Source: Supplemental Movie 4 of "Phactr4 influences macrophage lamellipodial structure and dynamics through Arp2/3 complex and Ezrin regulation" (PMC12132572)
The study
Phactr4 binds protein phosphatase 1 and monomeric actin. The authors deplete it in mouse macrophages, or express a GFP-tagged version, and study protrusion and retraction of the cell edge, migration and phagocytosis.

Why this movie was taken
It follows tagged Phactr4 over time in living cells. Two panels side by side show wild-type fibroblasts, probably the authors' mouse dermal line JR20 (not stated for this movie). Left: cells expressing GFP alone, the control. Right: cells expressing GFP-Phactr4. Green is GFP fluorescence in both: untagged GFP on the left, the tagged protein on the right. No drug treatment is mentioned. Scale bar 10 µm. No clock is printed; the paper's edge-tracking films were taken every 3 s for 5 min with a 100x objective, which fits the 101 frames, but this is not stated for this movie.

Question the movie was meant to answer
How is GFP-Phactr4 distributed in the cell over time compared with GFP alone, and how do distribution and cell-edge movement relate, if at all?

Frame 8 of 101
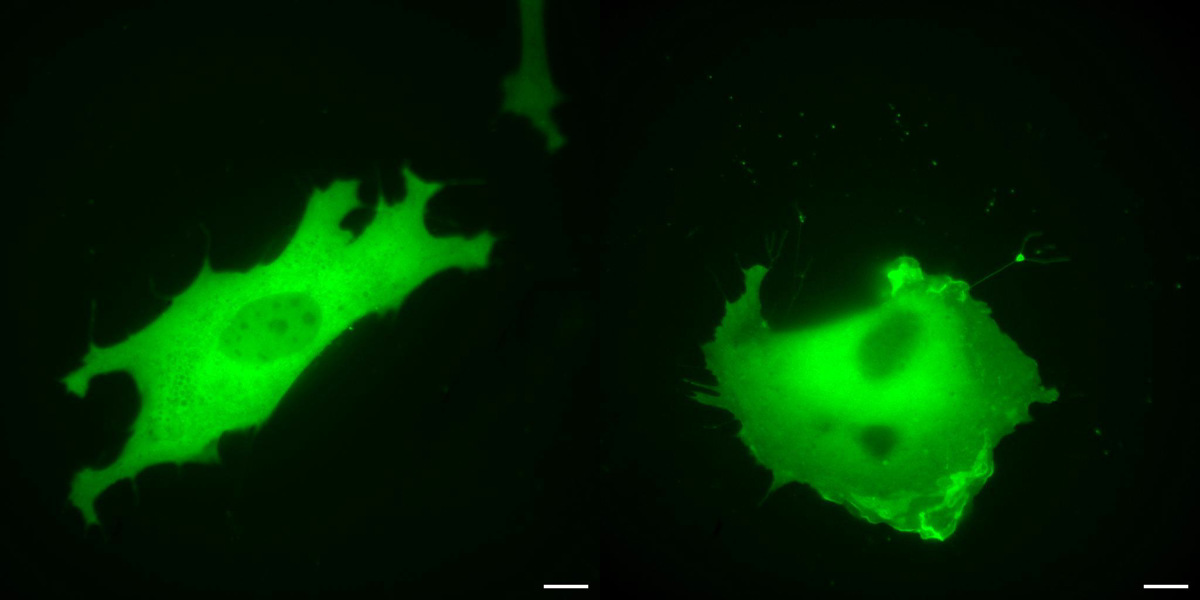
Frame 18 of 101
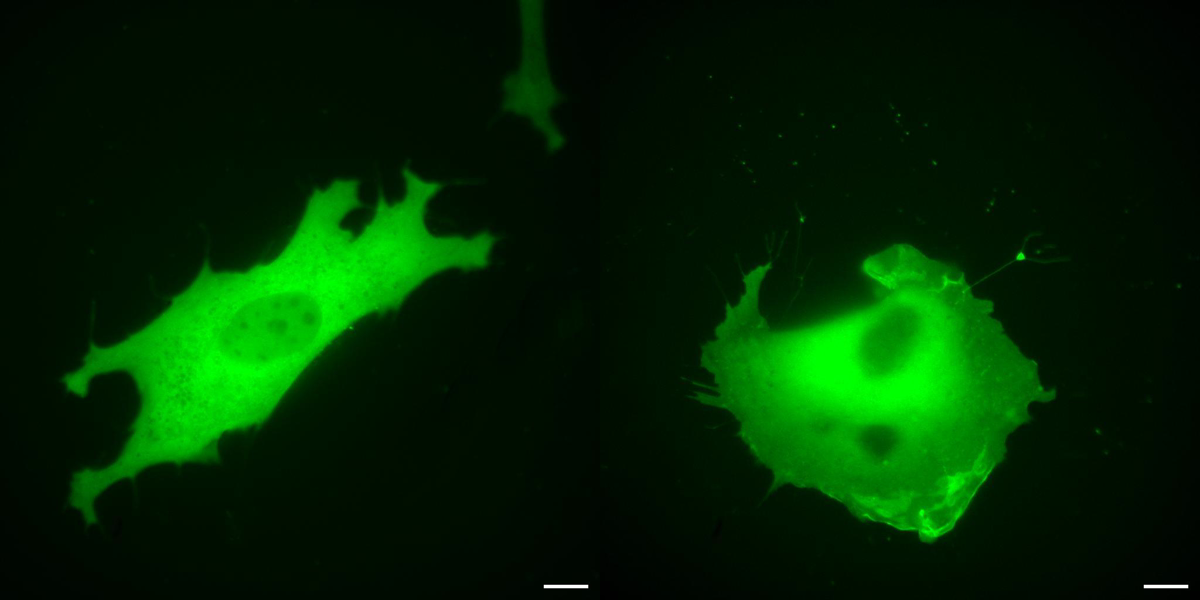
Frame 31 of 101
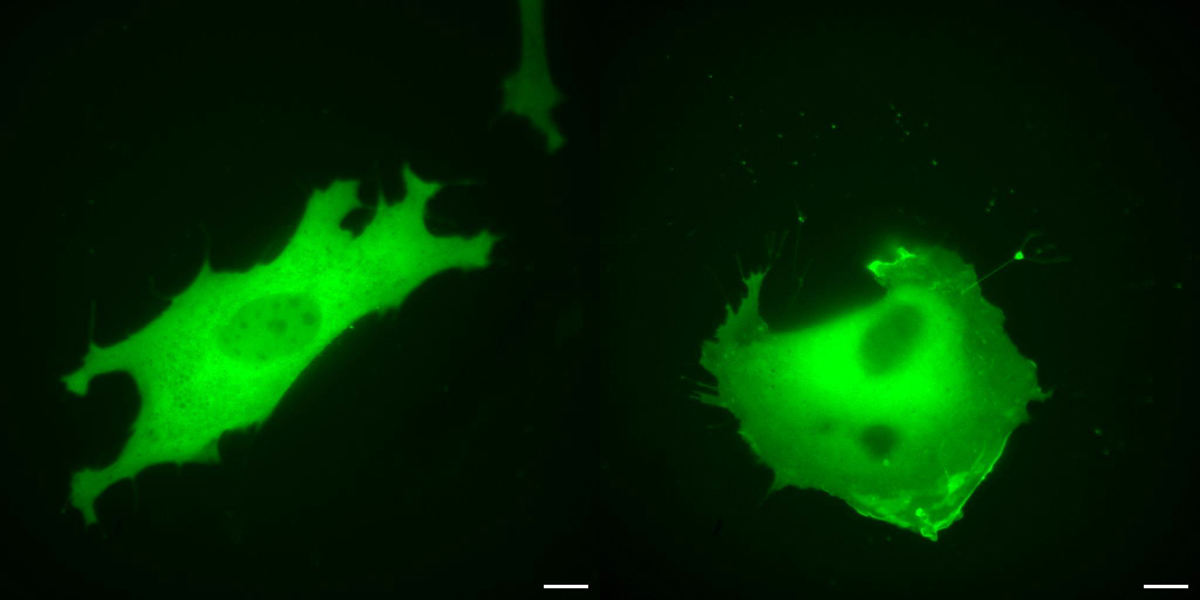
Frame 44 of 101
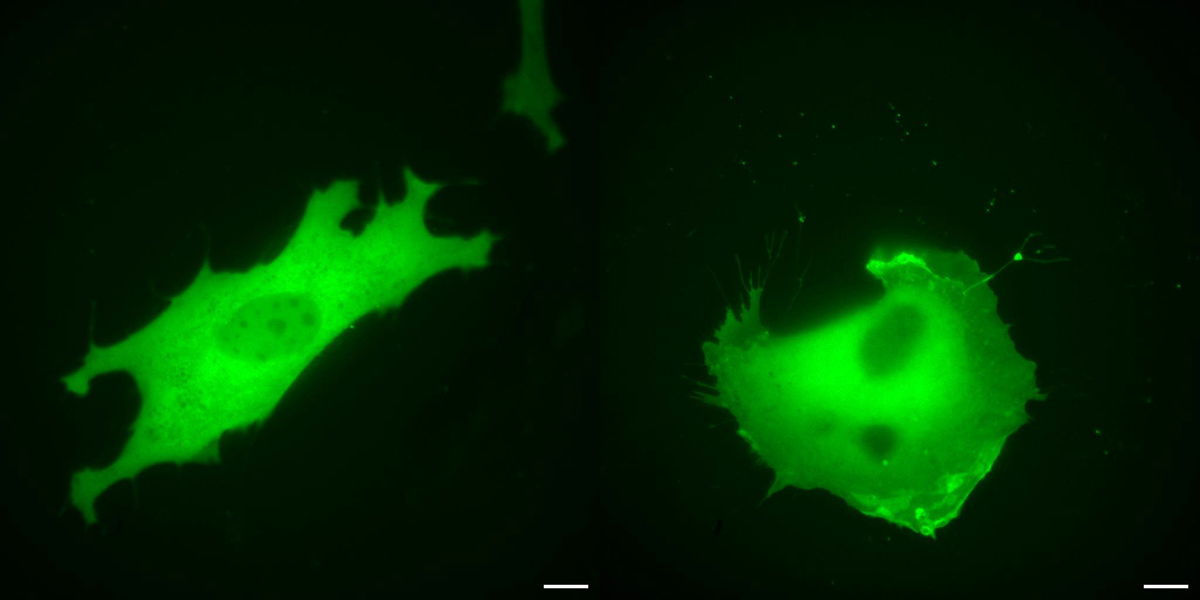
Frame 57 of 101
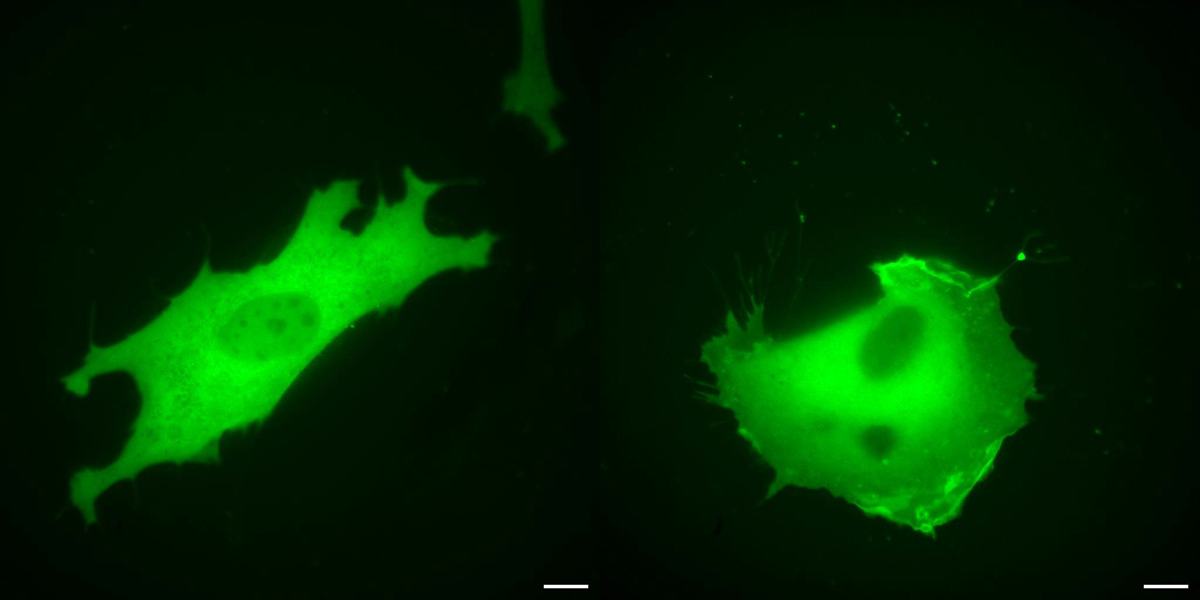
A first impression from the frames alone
GFP-Phactr4 signal is low in flat advancing sheets and rises as the same margin folds and withdraws, at two sites. Seen: the compact bright ruffle opens into a sheet that is dim except for rim and basal folds (frames 8-18). New area spreading alongside is as dim as lamella (frames 18-31), then the same region gains bright ridges as it folds back (frames 41-57). The sheet near the far corner is dim as it advances, then gains a bright line as it stops and draws back (frames 18-35). Known from other work: Phactr4 can bind PP1 when free actin monomer is low, and the complex is linked to cofilin dephosphorylation. Inference: the fusion could be recruited when protrusion fails and networks are dismantled, rather than at the advancing edge. Doubled membrane thickness predicts nearly the same pattern, so timing decides: a rise before the edge reverses would favour recruitment. Not universal: the later lobe advances with a bright margin (frames 61-70).

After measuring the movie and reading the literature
Phactr4 glow brightens as cell-edge sheets fold back
In one fibroblast making green-tagged Phactr4, thin sheets of cell edge are dim while they spread and gain bright lines as they stall, fold and draw back; the authors already report and count this, and whether the protein is newly recruited or the sheet is simply folded is not settled.

Cells crawl by pushing out thin sheets, which stall, curl into ruffles and withdraw. The first reader noticed that tagged Phactr4 looks faint in spreading sheets and bright when the same margin folds back.

What cannot be tested comes first. Deciding between recruitment and folding needs a second, volume or membrane, label in the same margin; there is none. The GFP-only cell barely moves (2 dynamic sectors of 240), so it is no folding control. PP1, free actin and cofilin have no readout.

What is seen is real, at both named sites and a third, in one cell. At the flank, edge signal drops from 166 to 87 as the sheet advances, then rises to 160 within ten frames of stalling. Beside the nucleus, a sheet at 65 when widest reaches 217 as it folds. It is not a rule: among 17 reversal events from a handful of sites, 4 do not brighten afterwards, two had brightened beforehand, and over all moving margins the correlation is weak.

I used two substitute tests. Timing: in this cell the median edge-to-interior ratio is flat before reversal and climbs after it, to 1.11 eight frames later; at the flank it begins at the stall, before clear withdrawal. Local total: at 4 of 4 boxed margins it stayed near constant (x1.11, 0.99, 0.86, 0.99) while area fell by 14-42%, as folding predicts. But the flank gain grows to x1.18-1.30 if the start frame is moved earlier, and one lobe first brightened while its area grew.

The second cell came out against folding. In Movie 6's untreated cell, 3 of 3 margins gained total signal (x1.86, 1.53, 1.23) at almost unchanged area, beyond the rise in its lamella (x1.15 and 1.06), and brightness often peaked around reversal. That favours added label there, although the display is clipped and its scaling unknown. With two cells disagreeing, I cannot choose. I keep folding as likely only for the main-movie cell.

The source paper already reports the observation. It says edge enrichment 'corresponds strongly with lamellipodial retraction', cites this movie, shows a kymograph, counts segments (Fig. 3F, 3G) and discusses cofilin. Rap2 and IQGAP1 show similar enrichment at retracting margins. What is left is a caveat: retraction-phase brightness alone does not separate recruitment from folding. The observation is confirmed and already published; its cause is untested.

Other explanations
(a) Added GFP-Phactr4 at stalled or folding margins (recruitment, or flow of labelled network from alongside): about 40% across both cells. For: media-6 totals x1.23-1.86 at constant area, peak around reversal, flank brightening at the stall. Against: main-movie totals near-conserved 4 of 4, median ratio flat before reversal; media-6 is clipped (background 0, up to 8% of box saturated) and has unknown display scaling.
(b) Pure thickness, so that free GFP would do the same: about 20%. Untested, since the GFP cell lacks ruffles. Against: fine bright ridges and rings on dim lamella, and media-6 totals rising without area loss (although thickening by inflow would allow this). The CK-666 cell is flat but blurred, so weak evidence.
(c) Bleaching correction, focus change or saturation as the whole cause: under 5%. Sites brighten at different frames while the lamella box stays x0.95-1.04.
Untested entirely: G-actin release, PP1 binding, cofilin dephosphorylation. No readout exists in the movie.

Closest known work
Nearest: PMC12132572 (source, opened in large part): the same finding from this movie, quantified. Left as new: only the local-total and reversal-timing checks, which conflict between two cells.
PMC12752515 (Rap2, passages opened): GFP-Rap2a reported not at the lamellipodium as it extends and accumulating on the ruffle as it retracts. Same pattern, other protein.
PMC5730206 (IQGAP1, passages opened): localises to retracting rather than protruding melanoma edges; other protein.
PMC2626280 (Phactr3/scapinin, passages opened): GFP-scapinin in actin ruffles; PP1-binding-deficient mutants induce cell retraction. Same family; no protrusion-retraction timing in the passages read.
PMC4236165 (Phactr3 N-terminus, abstract opening only): membrane and ruffle localisation through N-terminal residues.
PMC11378911 (Rho and ERM, abstract opening only): context for ezrin during retraction.

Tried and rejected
Folding as a general explanation: dropped after media-6 totals rose at constant area at 3 of 3 margins. Velocity-intensity cross-correlation over all moving sectors: too weak to decide. Pre-reversal rise in media-6 as proof of recruitment: few sites, event list changes with threshold 20/30/45, one sector with a meaningless ratio of 45-63 from near-zero inner signal. Free GFP as ruffle control: almost no moving sectors. Halo as proof of lifting: clear on top2, not decisive at the flank. One-line integrals: the top4 line sum rose 2260→2871 (frames 61-79), which spoke for a gain, but the box around it gave x0.96-1.10 (61→81), so label probably moved along the edge.

